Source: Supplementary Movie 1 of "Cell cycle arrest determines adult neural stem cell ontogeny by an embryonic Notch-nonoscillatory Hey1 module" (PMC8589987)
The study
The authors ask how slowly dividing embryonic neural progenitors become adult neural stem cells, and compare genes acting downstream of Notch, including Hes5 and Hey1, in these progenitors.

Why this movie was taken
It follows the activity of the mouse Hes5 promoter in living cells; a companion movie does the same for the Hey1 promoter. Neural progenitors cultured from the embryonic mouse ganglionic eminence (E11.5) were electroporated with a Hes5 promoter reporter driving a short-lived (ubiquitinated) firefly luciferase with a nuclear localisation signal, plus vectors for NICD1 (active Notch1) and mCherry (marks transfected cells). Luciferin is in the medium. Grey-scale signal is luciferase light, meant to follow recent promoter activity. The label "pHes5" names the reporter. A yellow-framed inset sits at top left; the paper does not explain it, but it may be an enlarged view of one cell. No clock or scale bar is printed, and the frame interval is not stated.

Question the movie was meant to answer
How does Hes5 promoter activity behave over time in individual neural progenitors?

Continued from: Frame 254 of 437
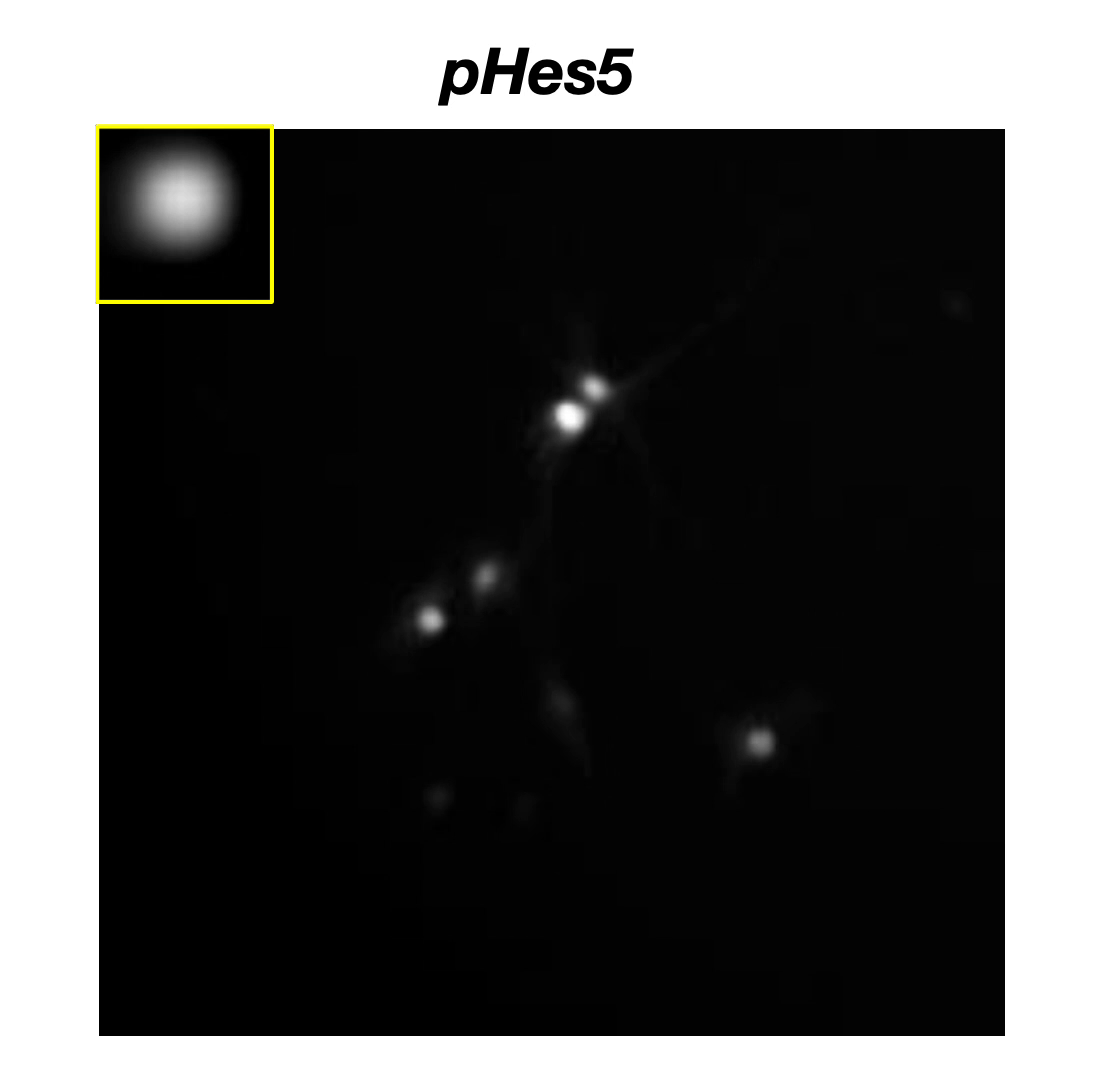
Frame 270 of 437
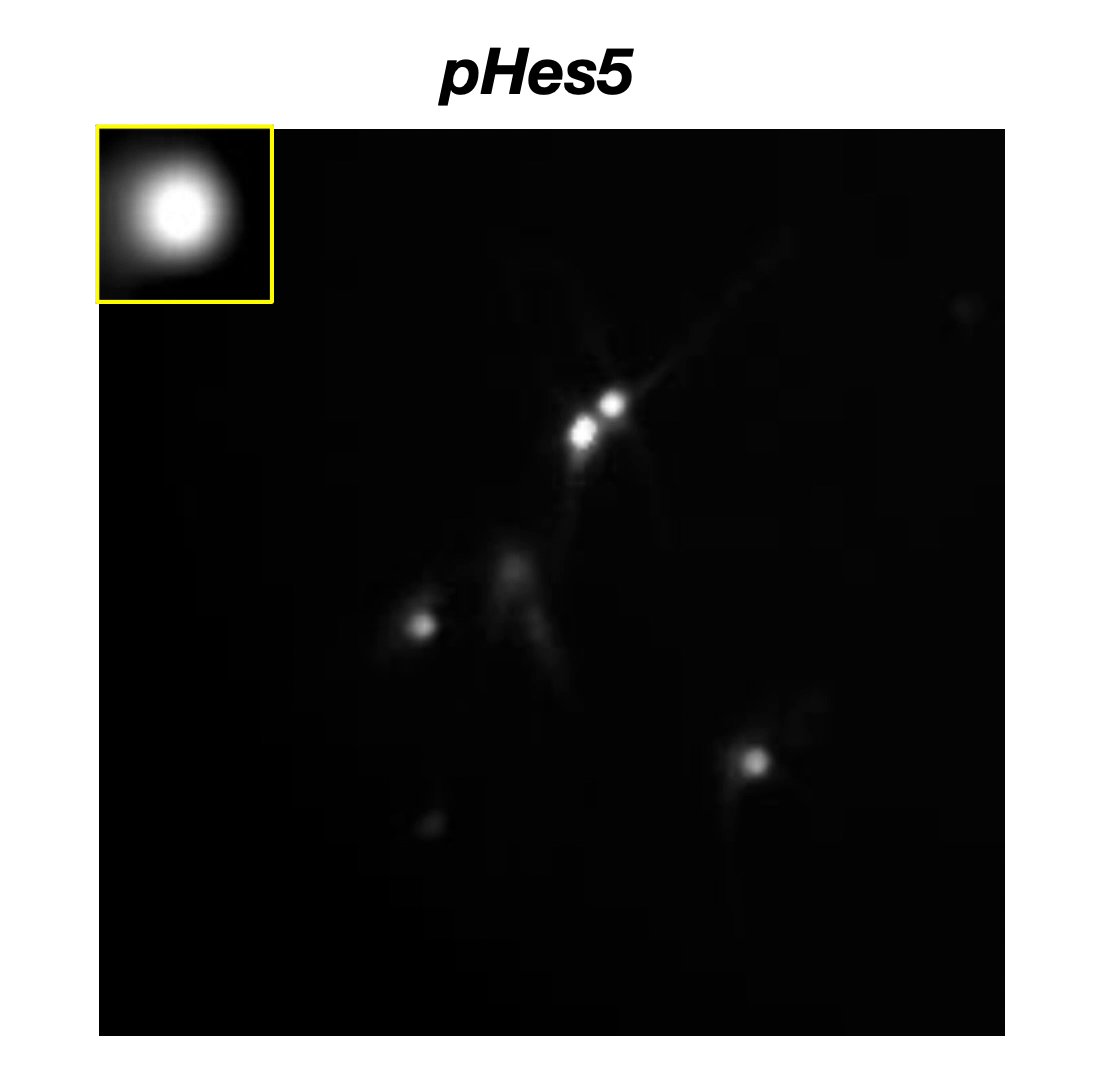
The inset-matched progenitor's Hes5 promoter starts another pulse: its reporter light stays low until about frame 257, then climbs steadily until the inset regains a broad saturated core at frame 270. Its soma remains compact in the main view, so more transcription is likelier than reshaping. This trough comes roughly 27 frames after the one at frames 226 to 229, close to the earlier spacing, as expected if delayed Hes5 self-repression has resumed after the plateau.

The intense process-bearing progenitor probably also increases output, since the dark overflow centre reappears at frames 264 to 267, while its neighbour brightens too. The long process now seems to meet the neighbour's soma, so its ownership is uncertain.

The right trio member dims while its light broadens, suggesting defocus or reporter spreading beyond the nucleus; promoter decline is not established. The faint bipolar cell migrates along its axis to reach it. The newest faint lower spot is lost.

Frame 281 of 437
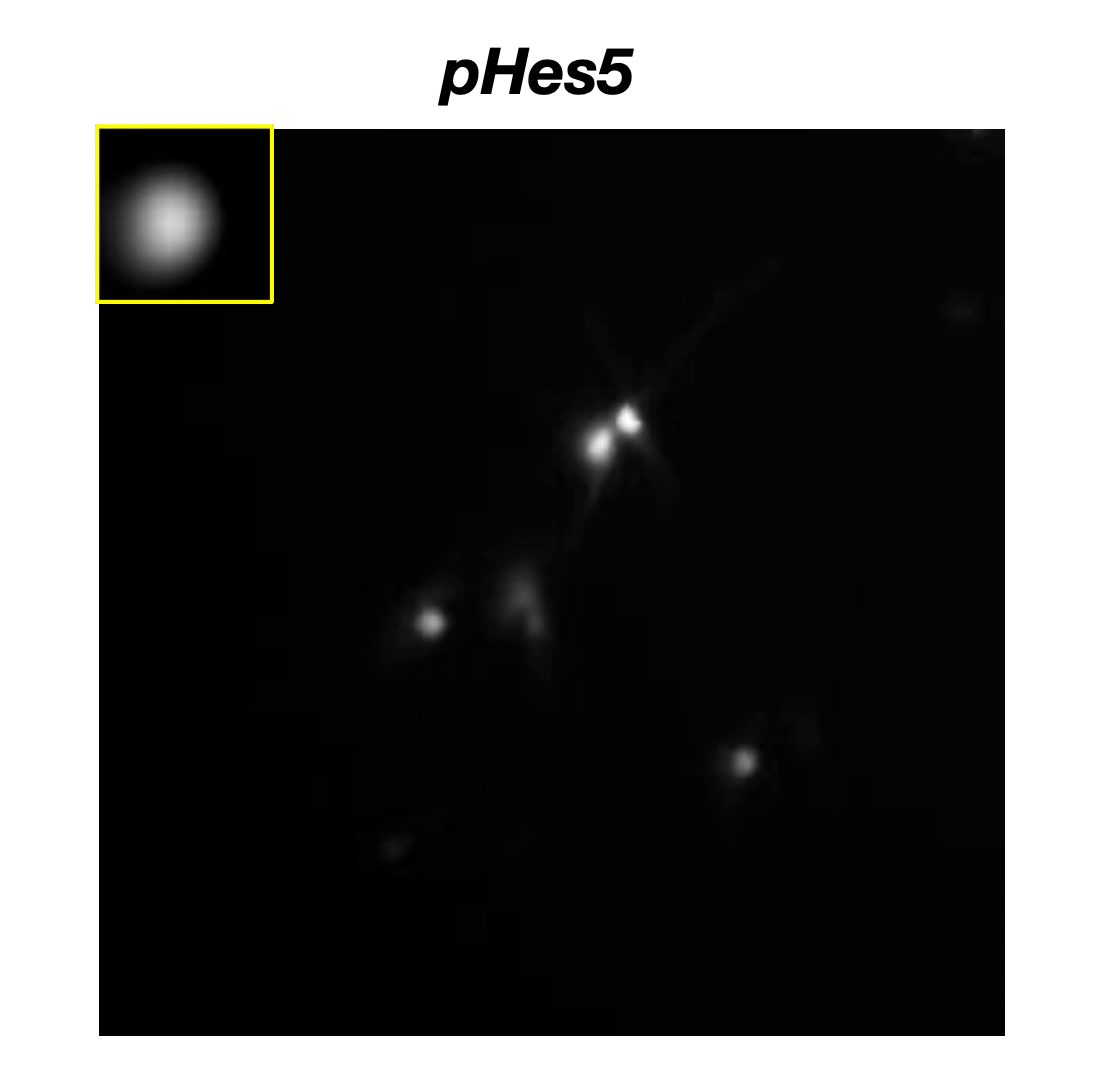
The inset-matched progenitor's Hes5 promoter passes another peak and turns down: its reporter light stays high from about frames 270 to 275, then falls quickly, leaving the inset core unsaturated by frame 281. The soma stays fairly compact and its process fades too, so luciferase loss after transcription slows is likelier than redistribution into the process; defocus could still contribute. This completes another rise and fall after the plateau, as renewed delayed Hes5 self-repression would predict.

The left trio member keeps its output while moving toward its neighbour, arguing against a field-wide loss of light. The lower of the touching central pair dims late as its light broadens, so its promoter change is uncertain; its partner stays intense. The two move together, possibly through adhesion, though their processes overlap too closely to assign.

The bipolar progenitor beside the right trio member shortens its visible tail. A faint lower progenitor migrates away and weakens.

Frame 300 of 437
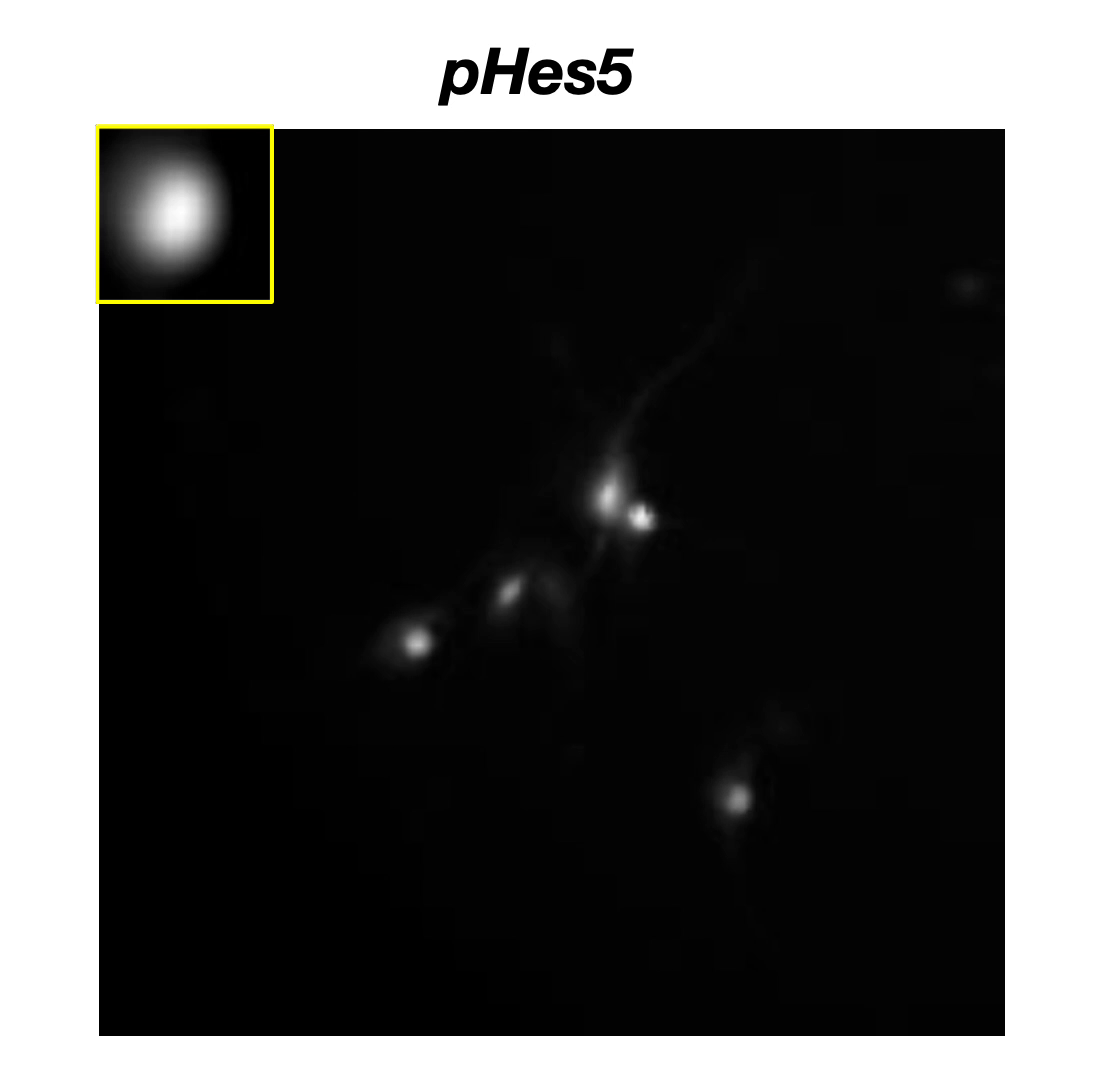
The inset-matched progenitor's Hes5 promoter completes its trough and starts another pulse: its reporter light is lowest near frames 284 to 287, then climbs until the inset core saturates again at frame 300. This low comes roughly 30 frames after the one near frames 254 to 257, so the earlier spacing persists after the plateau, as delayed Hes5 self-repression would predict. The soma stays compact as it moves along its lower process, making reshaping a weaker explanation.

The central pair swing around each other while moving toward the trio. The right-hand cell becomes lobed around frames 284 to 291, then compact again, so it did not divide. As it moves clear, the long process remains continuous with the left-hand cell, favouring that cell as its present owner.

The diffuse patch beside the left trio member resolves into a compact, elongated soma by frame 297, with faint light remaining beside it. Such quick sharpening suggests refocusing or separation of the two overlapping progenitors, rather than promoter activation alone.

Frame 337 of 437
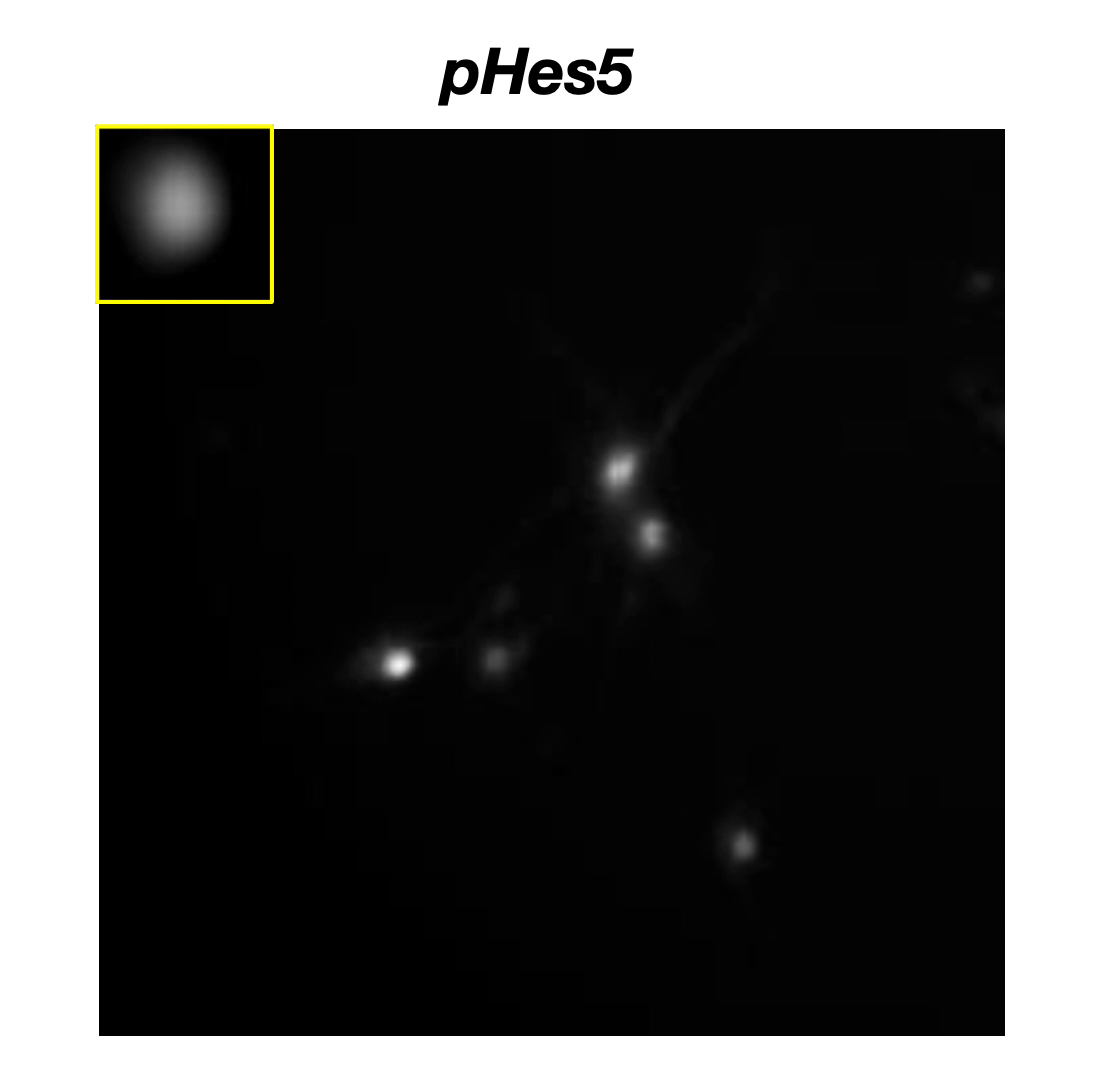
The inset-matched progenitor's Hes5 promoter keeps pulsing, but this pulse is weaker. Its reporter light falls by about a quarter from the high at frame 300 to a low around frames 311 to 314, peaks modestly near frame 325 without the earlier saturation, then drops to its dimmest here by frame 337. The 25-frame spacing of the peaks fits the earlier rhythm, so delayed Hes5 self-repression probably still sets timing while pulse height varies. The soma stays compact as it migrates, though focus could contribute.

The left trio member brightens while compact, to about five times its low near frame 146, arguing against general luciferin or NICD1 loss. Its neighbour dims and moves beside it, and the faint light left behind becomes a distinct spot, supporting two separating progenitors.

The central pair comes apart as the left-hand cell turns back toward the long process. This cell spreads, becomes lobed and then compacts without dividing, so its fluctuations are ambiguous; its partner stays bright to about frame 319, then loses about a third of its light. Faint cells become detectable at the field's edge.

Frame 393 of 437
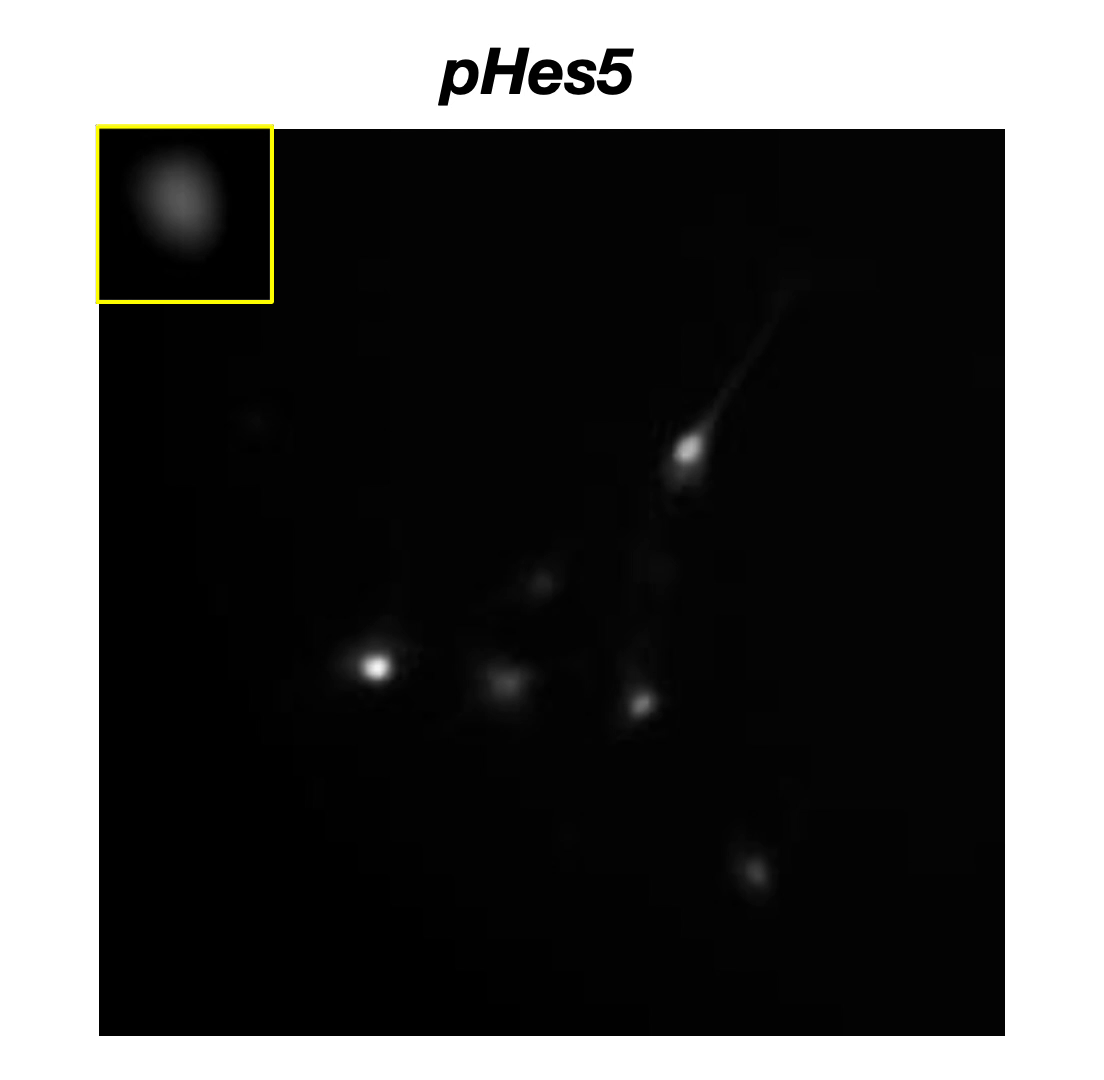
The inset-matched progenitor's Hes5 promoter output is winding down through shallow pulses. Its reporter light recovers modestly to a peak near frame 349, dips near frame 365, rises only slightly around frame 374, then falls to a new low by frames 390 to 393, while the soma stays compact. Both rises follow the one before at about the earlier spacing, so delayed Hes5 self-repression may still be cycling at lower amplitude. Declining NICD1 plasmid expression could lower the output, though the last small rise could be fluctuation and defocus remains possible.

The left trio member stays intense and compact, arguing against a general luciferin loss. The process-bearing progenitor's former partner brightens around frames 346 to 356 as it migrates away behind a short leading process. It then falls to about half that level and stays dim once compact, making falling promoter output plausible. The process-bearing cell reverses again and moves up its long process. The left trio member's neighbour approaches it, then retreats and becomes diffuse. The faint cells at the field's edge are no longer detectable.

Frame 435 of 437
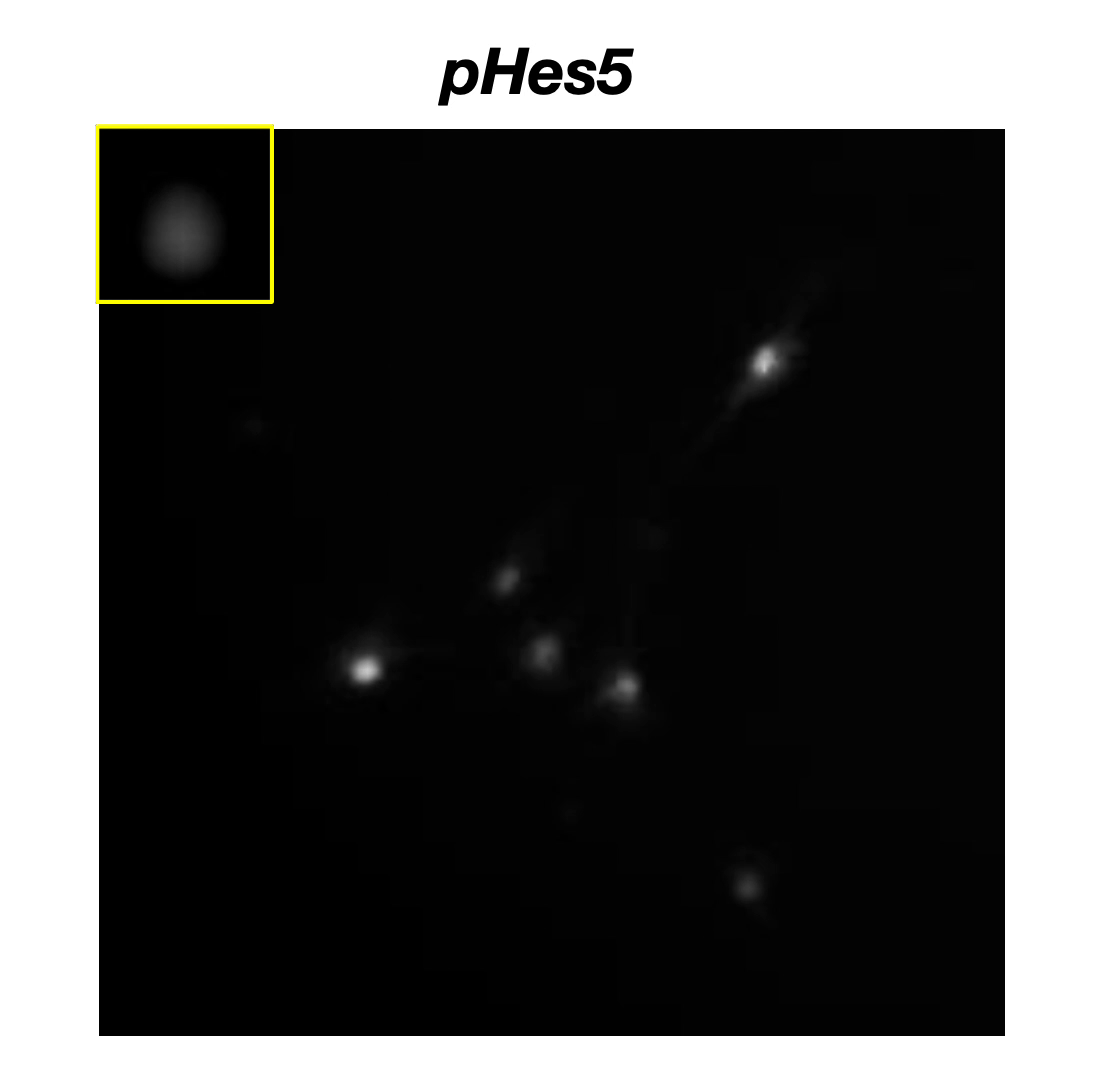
The inset-matched progenitor's Hes5 promoter is still fluctuating, but only weakly. Its reporter light stays low to about frame 400, rises slightly by frames 402 to 405, stays on a broad, shallow high to about frame 426, then returns to a low by frame 435 while the soma stays compact. Low-amplitude Hes5 self-repression could still produce this, probably with weaker NICD1 drive, but the rise is small enough that noise or focus could account for it. Across the movie this cell gives repeated pulses that vary in height more than in spacing, lapse once into a plateau, and fade late.

The left trio member, steady since about frame 340, dims by about a quarter late, so some shared decline in luciferin or NICD1 is harder to exclude. Against a simple field-wide loss, the process-bearing progenitor keeps its output, the faint upper cell becomes clearer, and the diffuse cell beside the trio sharpens after frame 421, though refocusing may explain the last two.

The process-bearing progenitor's soma advances along its long process and draws out a trailing process, as in nuclear translocation. Its former partner is lobed at frames 400 and 414, then compact, so it has not divided.

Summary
Active Notch1 (NICD1), supplied by plasmid, should drive the Hes5 promoter through RBPJ, while Hes5 protein, as other work shows, can repress its own promoter. Unstable luciferase reports the balance. Cells differed widely in output from the start. The inset-matched progenitor pulsed repeatedly, with lows near frames 19, 51, 78, 104, 129 and 156, usually 25–32 frames apart. It recovered in two steps and stayed high from frame 184 to about 216, then pulsed again, with lows near frames 228, 255, 285, 313 and 338. Its mean level and then its pulses shrank after about frame 300, and its light was low at frame 435. Waning NICD1 could explain that, but focus or luciferin loss could contribute. The right trio member also pulsed, with highs near frames 37, 70, 104, 135, 164, 194 and 223, about 29–34 frames apart. Other cells changed out of step: the process-bearing progenitor stayed intense for long stretches, and the left trio member rose slowly about five-fold between frames 146 and 341. The cells also migrated, with several somata advancing toward or along processes. About a third of the file's frames repeat the previous image, leaving 289 distinct images, and the real interval is unknown, so no period in hours follows.

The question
Hes5 promoter activity is dynamic in individual progenitors: in the inset-matched cell it rises and falls repeatedly, with varying height but fairly regular spacing, which fits oscillation. The clearest evidence is the falls and recoveries across frames 19–156 and 228–338. Frames 184–216 show a lapse, and the last pulses are barely above possible noise. The right trio member pulses at a slightly longer spacing and drifts in and out of step with the first cell, so the pulses are not a shared signal. In the companion Hey1 movie, three followed cells fluctuate less than half as much around their slow trends and show no comparable repeat. The movie answers the question for two followed cells; movement, overlap and display saturation obscure others, and the feedback mechanism is not tested. Imposed NICD1 also means endogenous Notch dynamics may differ.

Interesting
First, the inset-matched progenitor's pulsing lapses into a plateau (frames 184–216), with an abrupt start, then resumes. Feedback may temporarily weaken, perhaps with cell-cycle phase. I am fairly sure of the plateau, because the cell is not saturated in the main view, but not of its cause. Imaging with a cell-cycle reporter and tagged Hes5 protein would test this.

Second, the process-bearing progenitor's soma reverses repeatedly along its long process and, around frame 435, moves with a process trailing behind. This resembles nuclear translocation. I am confident about the movement, not its mechanism. Nuclear and centrosome labels, with myosin II or dynein inhibition, would test it, as would a control without NICD1.

Third, no bright progenitor clearly divides; two-lobed somata become compact again, and only a faint cell near frames 97–102 may have split. If each pulse lasts about three hours, as HES5 oscillations do on average in spinal cord (PMC6597611), the movie would cover roughly two days, so sustained Notch activity might be slowing division; this remains a guess. Tracking mCherry and a histone marker, with and without NICD1, would test it.

